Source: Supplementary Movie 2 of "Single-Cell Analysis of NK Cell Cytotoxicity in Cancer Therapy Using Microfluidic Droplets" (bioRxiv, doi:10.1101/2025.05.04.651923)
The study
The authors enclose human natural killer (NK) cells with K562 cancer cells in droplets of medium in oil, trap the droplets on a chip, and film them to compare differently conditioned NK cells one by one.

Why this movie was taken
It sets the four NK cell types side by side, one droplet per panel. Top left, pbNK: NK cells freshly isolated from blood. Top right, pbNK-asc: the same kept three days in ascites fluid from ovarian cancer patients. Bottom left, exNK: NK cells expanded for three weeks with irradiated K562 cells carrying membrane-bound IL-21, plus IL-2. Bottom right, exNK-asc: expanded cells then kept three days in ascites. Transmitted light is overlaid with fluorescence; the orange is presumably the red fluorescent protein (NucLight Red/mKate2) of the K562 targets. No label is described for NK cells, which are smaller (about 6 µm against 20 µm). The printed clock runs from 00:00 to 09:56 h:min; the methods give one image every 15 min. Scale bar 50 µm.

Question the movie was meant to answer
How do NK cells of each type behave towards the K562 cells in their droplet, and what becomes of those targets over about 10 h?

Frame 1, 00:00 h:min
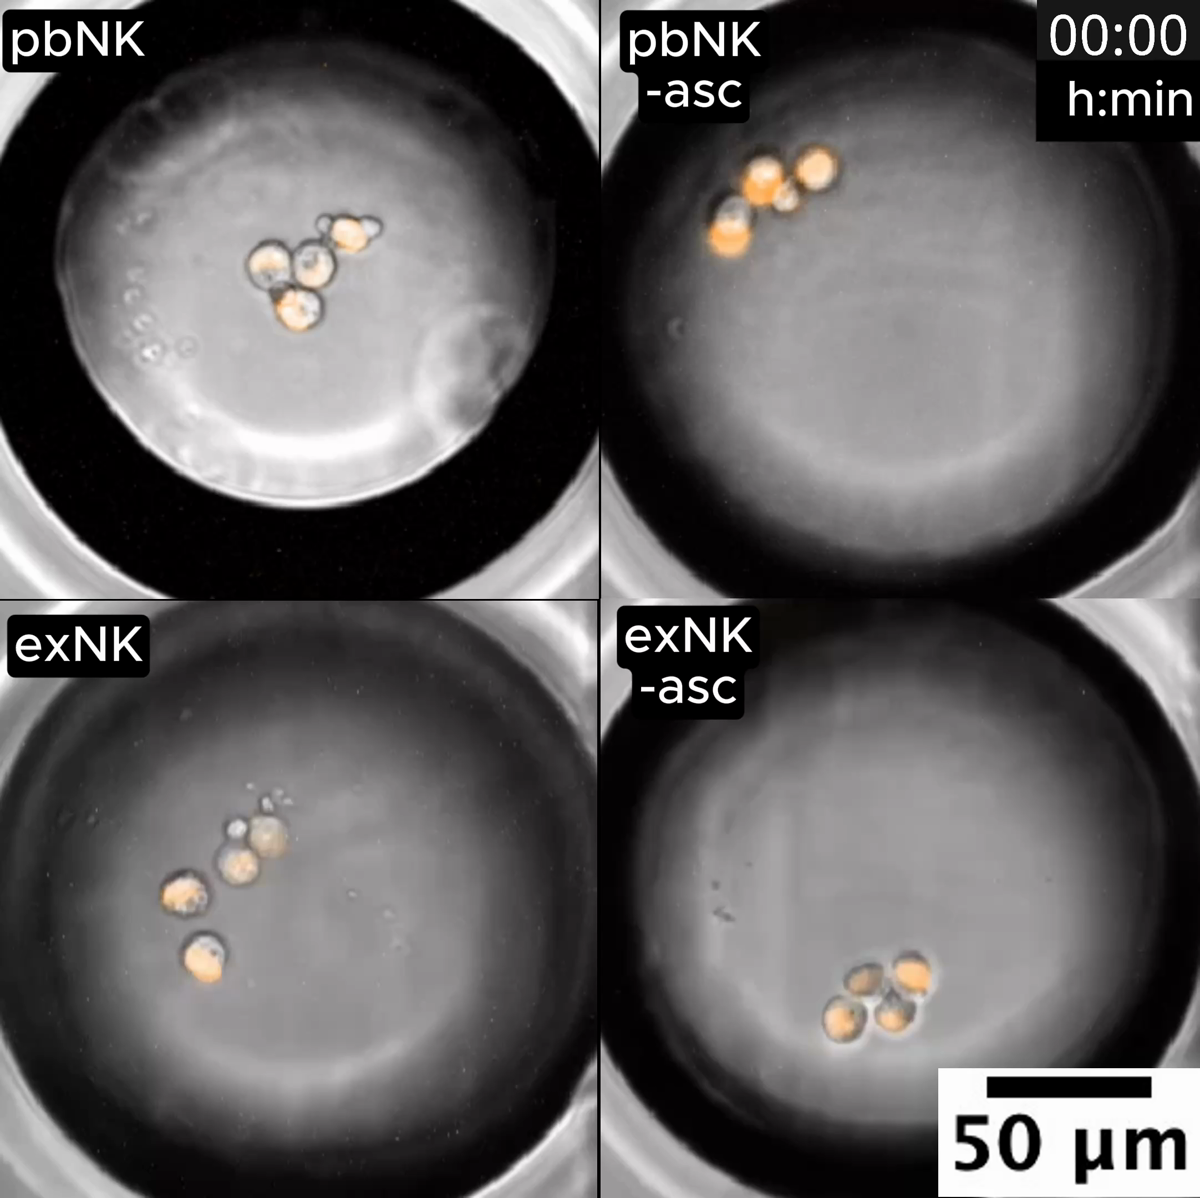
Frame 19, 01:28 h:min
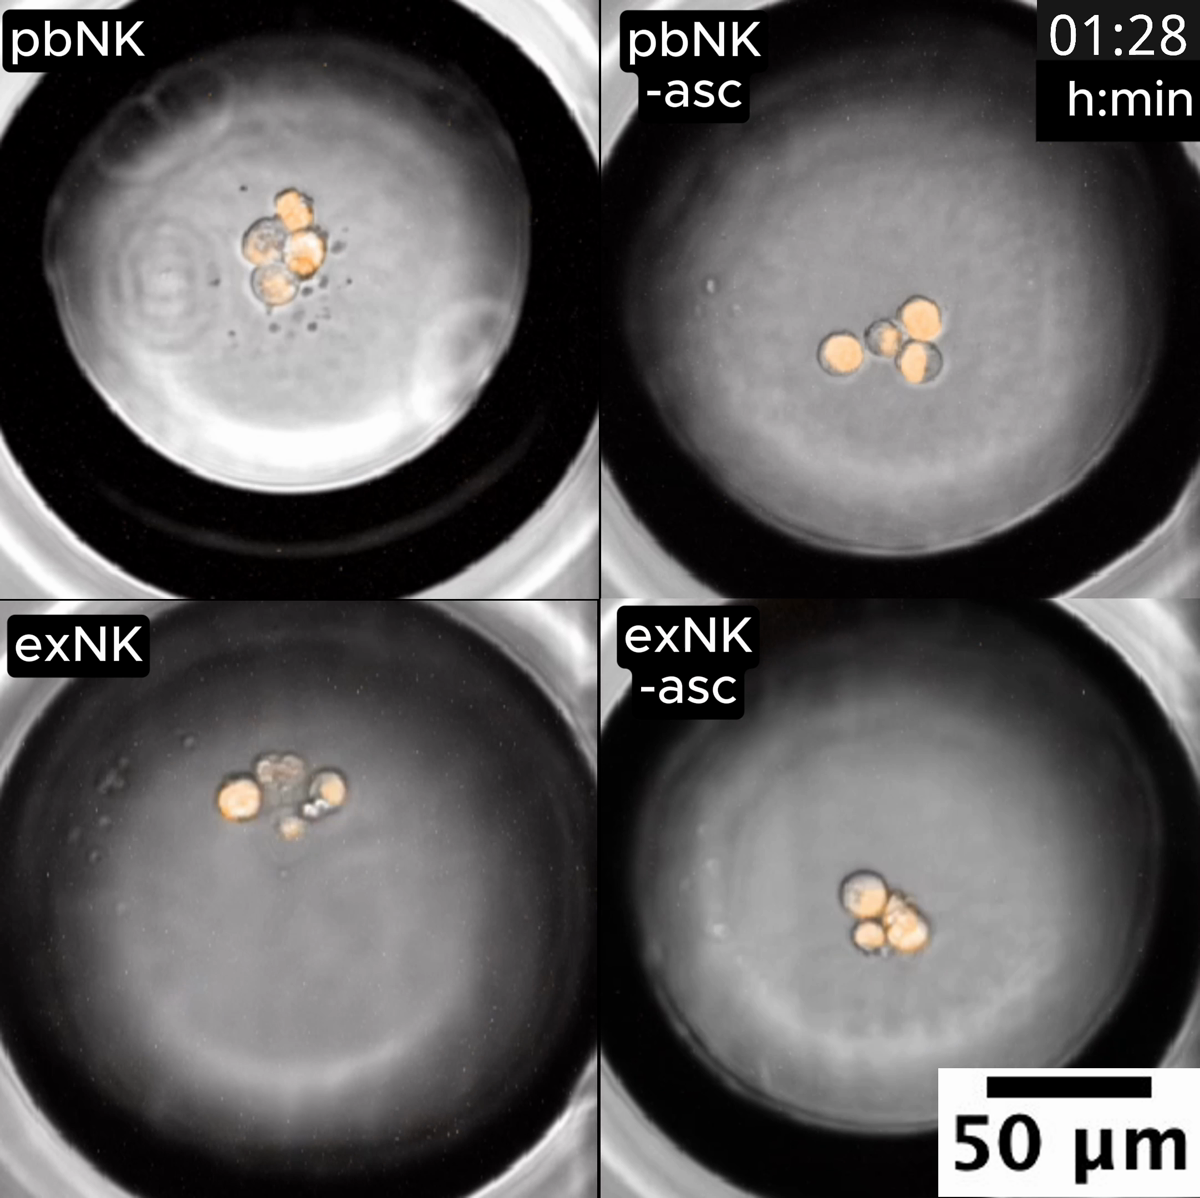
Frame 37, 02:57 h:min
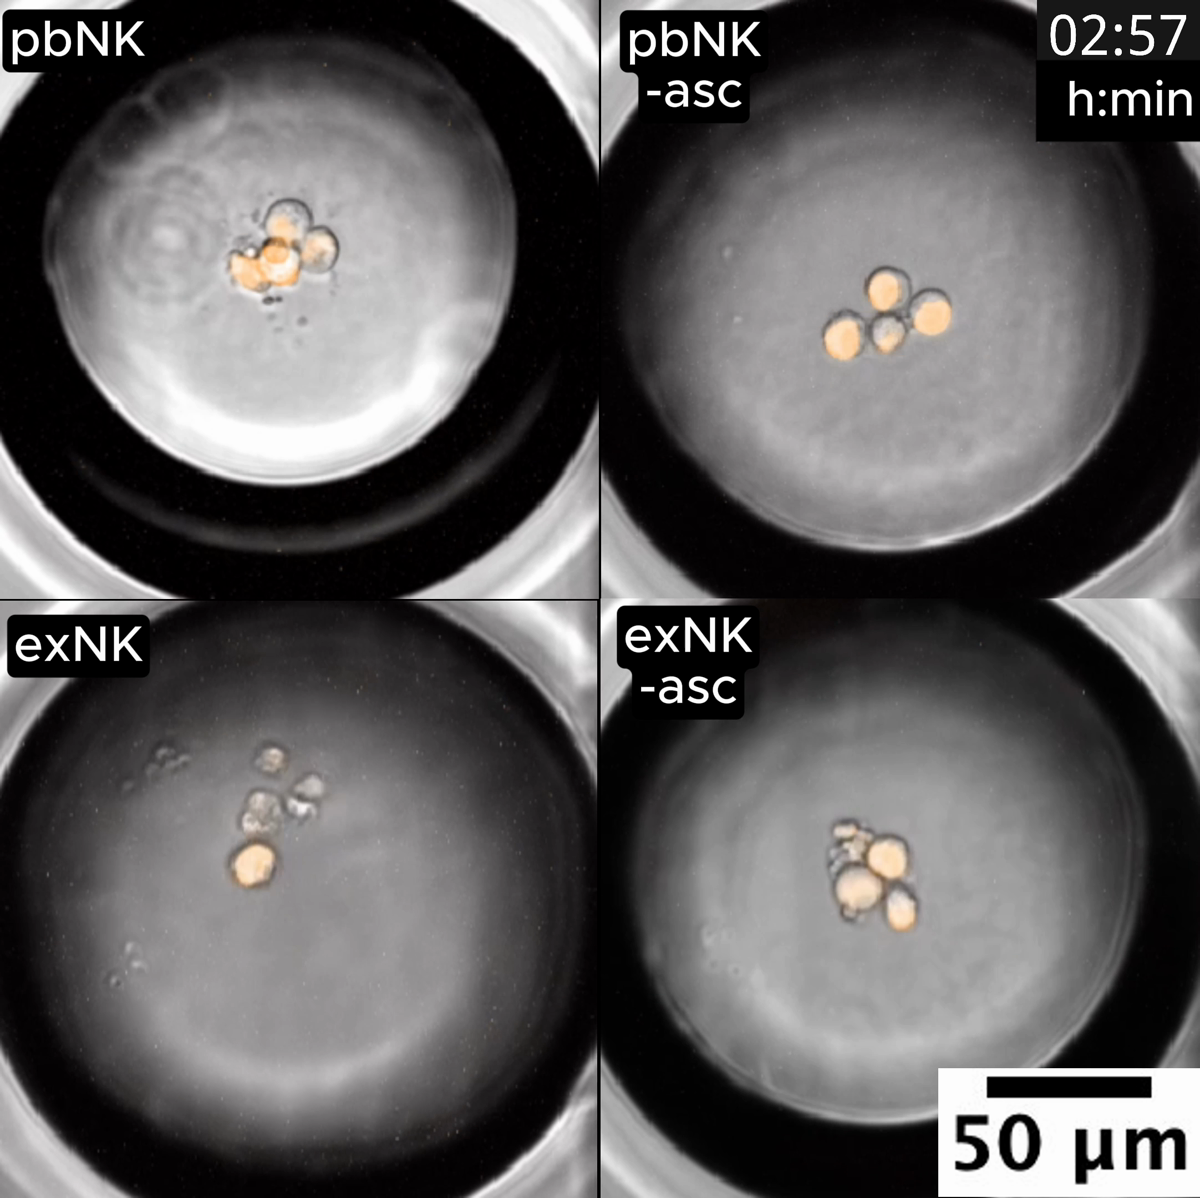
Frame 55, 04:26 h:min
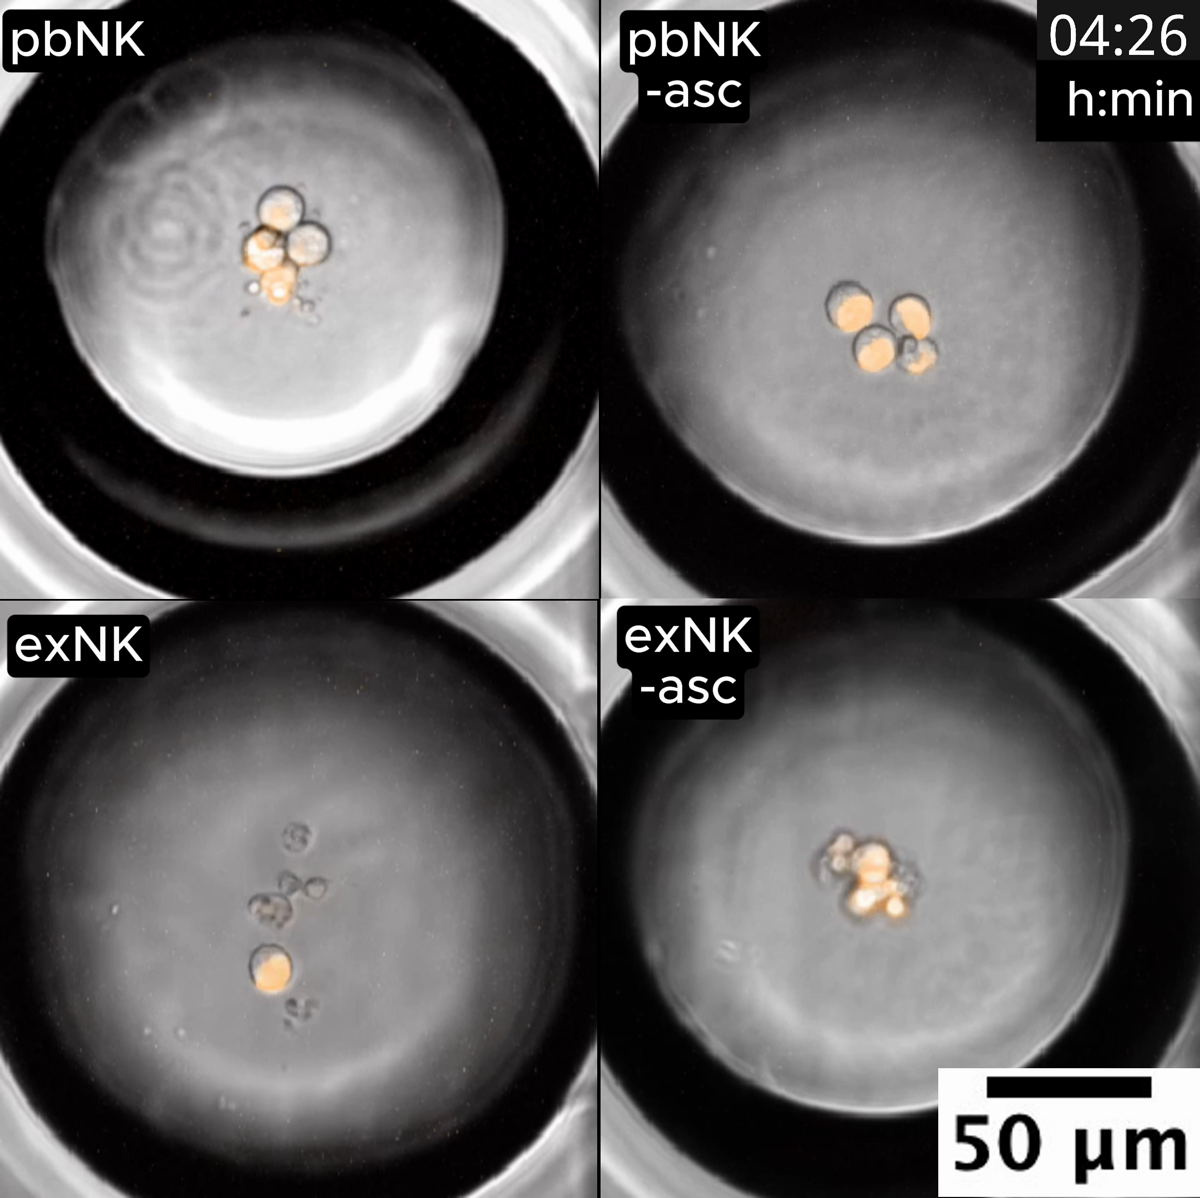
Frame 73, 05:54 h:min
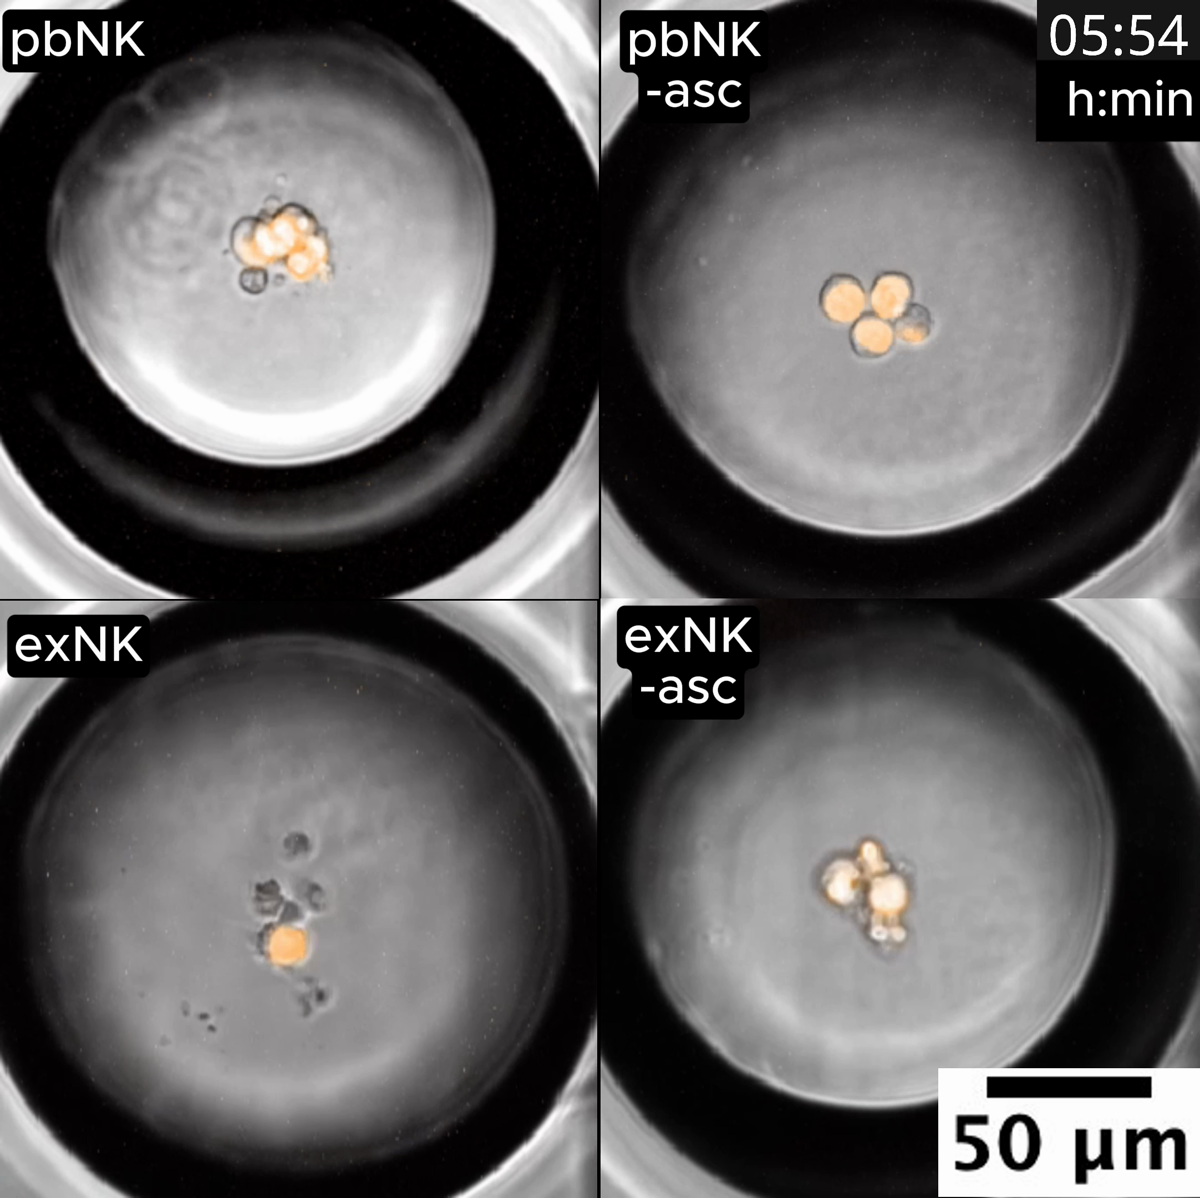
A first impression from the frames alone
NK-sized body stays on one K562 target for over five hours, then appears outside with no rupture between: non-lytic synapse or transient cell-in-cell state. Frames: a ring-edged body about 8 µm wide lies within the outline of one target from 00:14 to about 05:39. At 05:54 the ring is gone and a reporter-free, granular dark sphere of similar size sits outside the cluster. The target did not visibly burst. Known from other work: lytic NK contacts with K562 usually resolve much sooner, and NK cells can enter tumour cells and leave again. Inference: a stalled synapse, internalisation and escape, or simple stacking at the droplet floor. The movie has no z information, and identity across 05:39 to 05:54 is inferred from size and texture.

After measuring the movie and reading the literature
NK-sized body overlaps one K562 five hours
In one droplet, a body the size of a natural killer cell stays over or within one leukaemia cell for about five and a half hours, and then a similar free cell appears beside the cluster with no visible bursting; whether it was inside or only lying on top cannot be told from this movie.

Natural killer cells kill leukaemia cells by docking on their surface, and can also push into tumour cells. Did one pbNK cell here dock, lie on top, or go in and come out? The tests that would settle it, depth and membrane labels, cannot be run on this file, and the reporter test was inconclusive. What follows is one event in one droplet.

The observation holds. The movie has about 41 distinct images, each shown for three frames. At 00:00 a dark body sits in the notch beside one target. In 23 of 23 images from 00:14 to 05:39 a dark-rimmed body, mostly 6-7.5 µm wide, overlaps one target about 13.5 µm wide. At 05:54 the ring is gone and a reporter-free sphere of 7.4 µm lies free of the cluster. No comparable free cell was seen just before, and no target bursts then. Which target had carried it, and whether that target survived, is unknown.

Geometry favours embedding. The body's centre is inside the outline in 22 of 22 fitted images. In Movie 3 a marked attached NK cell is outside in 31 of 31. In the pbNK-asc droplet, also one NK cell with four targets, the small body mostly lies in gaps and clearly overlaps a target in only about 4 of 39 images, judged by eye.

Other measurements go against it. The body's edge projects slightly beyond the target in 16 of 22 images, by up to 27% of its diameter. Reporter signal in the ring is higher than opposite it before blend correction, and lower in 16 of 22 only after. The pbNK cluster is stacked in depth, unlike either control. I put embedding and exit at about 45%, stacking at 40%, a vacuole or fragment at 15%. That ring and sphere are one NK cell is inferred; how it would enter or leave is untested.

The first reader's duration argument fails: mean pbNK attachment is 7.7 h and most pbNK actions are 'only attachment'. Text, legends and Figs 1-5 show no cell within a cell. Supplementary Fig. 12 could not be opened.

Entry would not be new. The nearest paper I opened scores K562 as a host for an NK line. Another says internalised cells can be released intact and cites a 1995 study of NK penetration into K562, which I have not read. A timed stay and exit would be a modest addition. Confocal stacks with a labelled NK membrane would decide it.

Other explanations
(1) NK cell held by a stable synapse above or below the target, seen in projection: about 40%. For: the edge projects in 16 of 22; reporter shows through; this cluster overlaps in depth (frames 16, 22, 28), unlike the flat pbNK-asc cluster and the single pair, so neither control fully matches; long attachment is ordinary in this paper. Against: a randomly oriented contact would fall within the observed radius about 17% of the time (22-29% if flattened), yet 22 of 22 did; but the images are not independent and orientation on a droplet floor is not random. (2) A target vacuole, nuclear feature or engulfed fragment, with the NK cell hidden until 05:54: about 15%. For: a dying fourth target sheds fragments; reporter in the ring. Against: NK-like size, and the ring is lost in the same interval in which the free cell appears. (3) Compression or repeated-frame artefact: under 2% (23 distinct images).

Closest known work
Nearest opened: PMC3610684 (passages): tumour/immune cell-in-cell survey; Table 1 scores K562 with NK92MI as '+' after 4 h. Same host line; differs in an NK line, cytospins, endpoint, no exit. PMC3824662 (passages): NK cells in tumour cells; says internalised cells may be released intact though most die. It cites Radosevic et al. 1995, Cytometry, 'Occurrence and a possible mechanism of penetration of natural killer cells into K562 target cells during the cytotoxic interaction', the closest by title; known only from that citation, not read, not found by search. PMC9016064 (passages): NK line inside liver cancer cells, >60% of hosts die in 24 h. PMC3945532 (passages): NK contact durations over 8 h in microwells, 293T targets. PMC4820656 (not opened): about 75% of resting NK cells non-cytotoxic to K562. Left as new, if real: the timed entry, stay and exit of a primary NK cell in 1 isolated droplet.

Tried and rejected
Reporter exclusion from the ring as a test of embedding: raw signal is higher in the ring, corrected signal lower in 16 of 22; overlay is not linear and red saturates, so it does not decide. Fits at frame 10 (ring image) and frame 100 (free sphere) failed. Movie 3's cytotoxic pair was unreliable (target deforms, marker not found in 4 frames) and its non-cytotoxic pair was viewed, not measured. Following the carrier after 05:54: not possible. Unusual duration as an argument for a stalled synapse: rejected, such durations are ordinary in this paper.

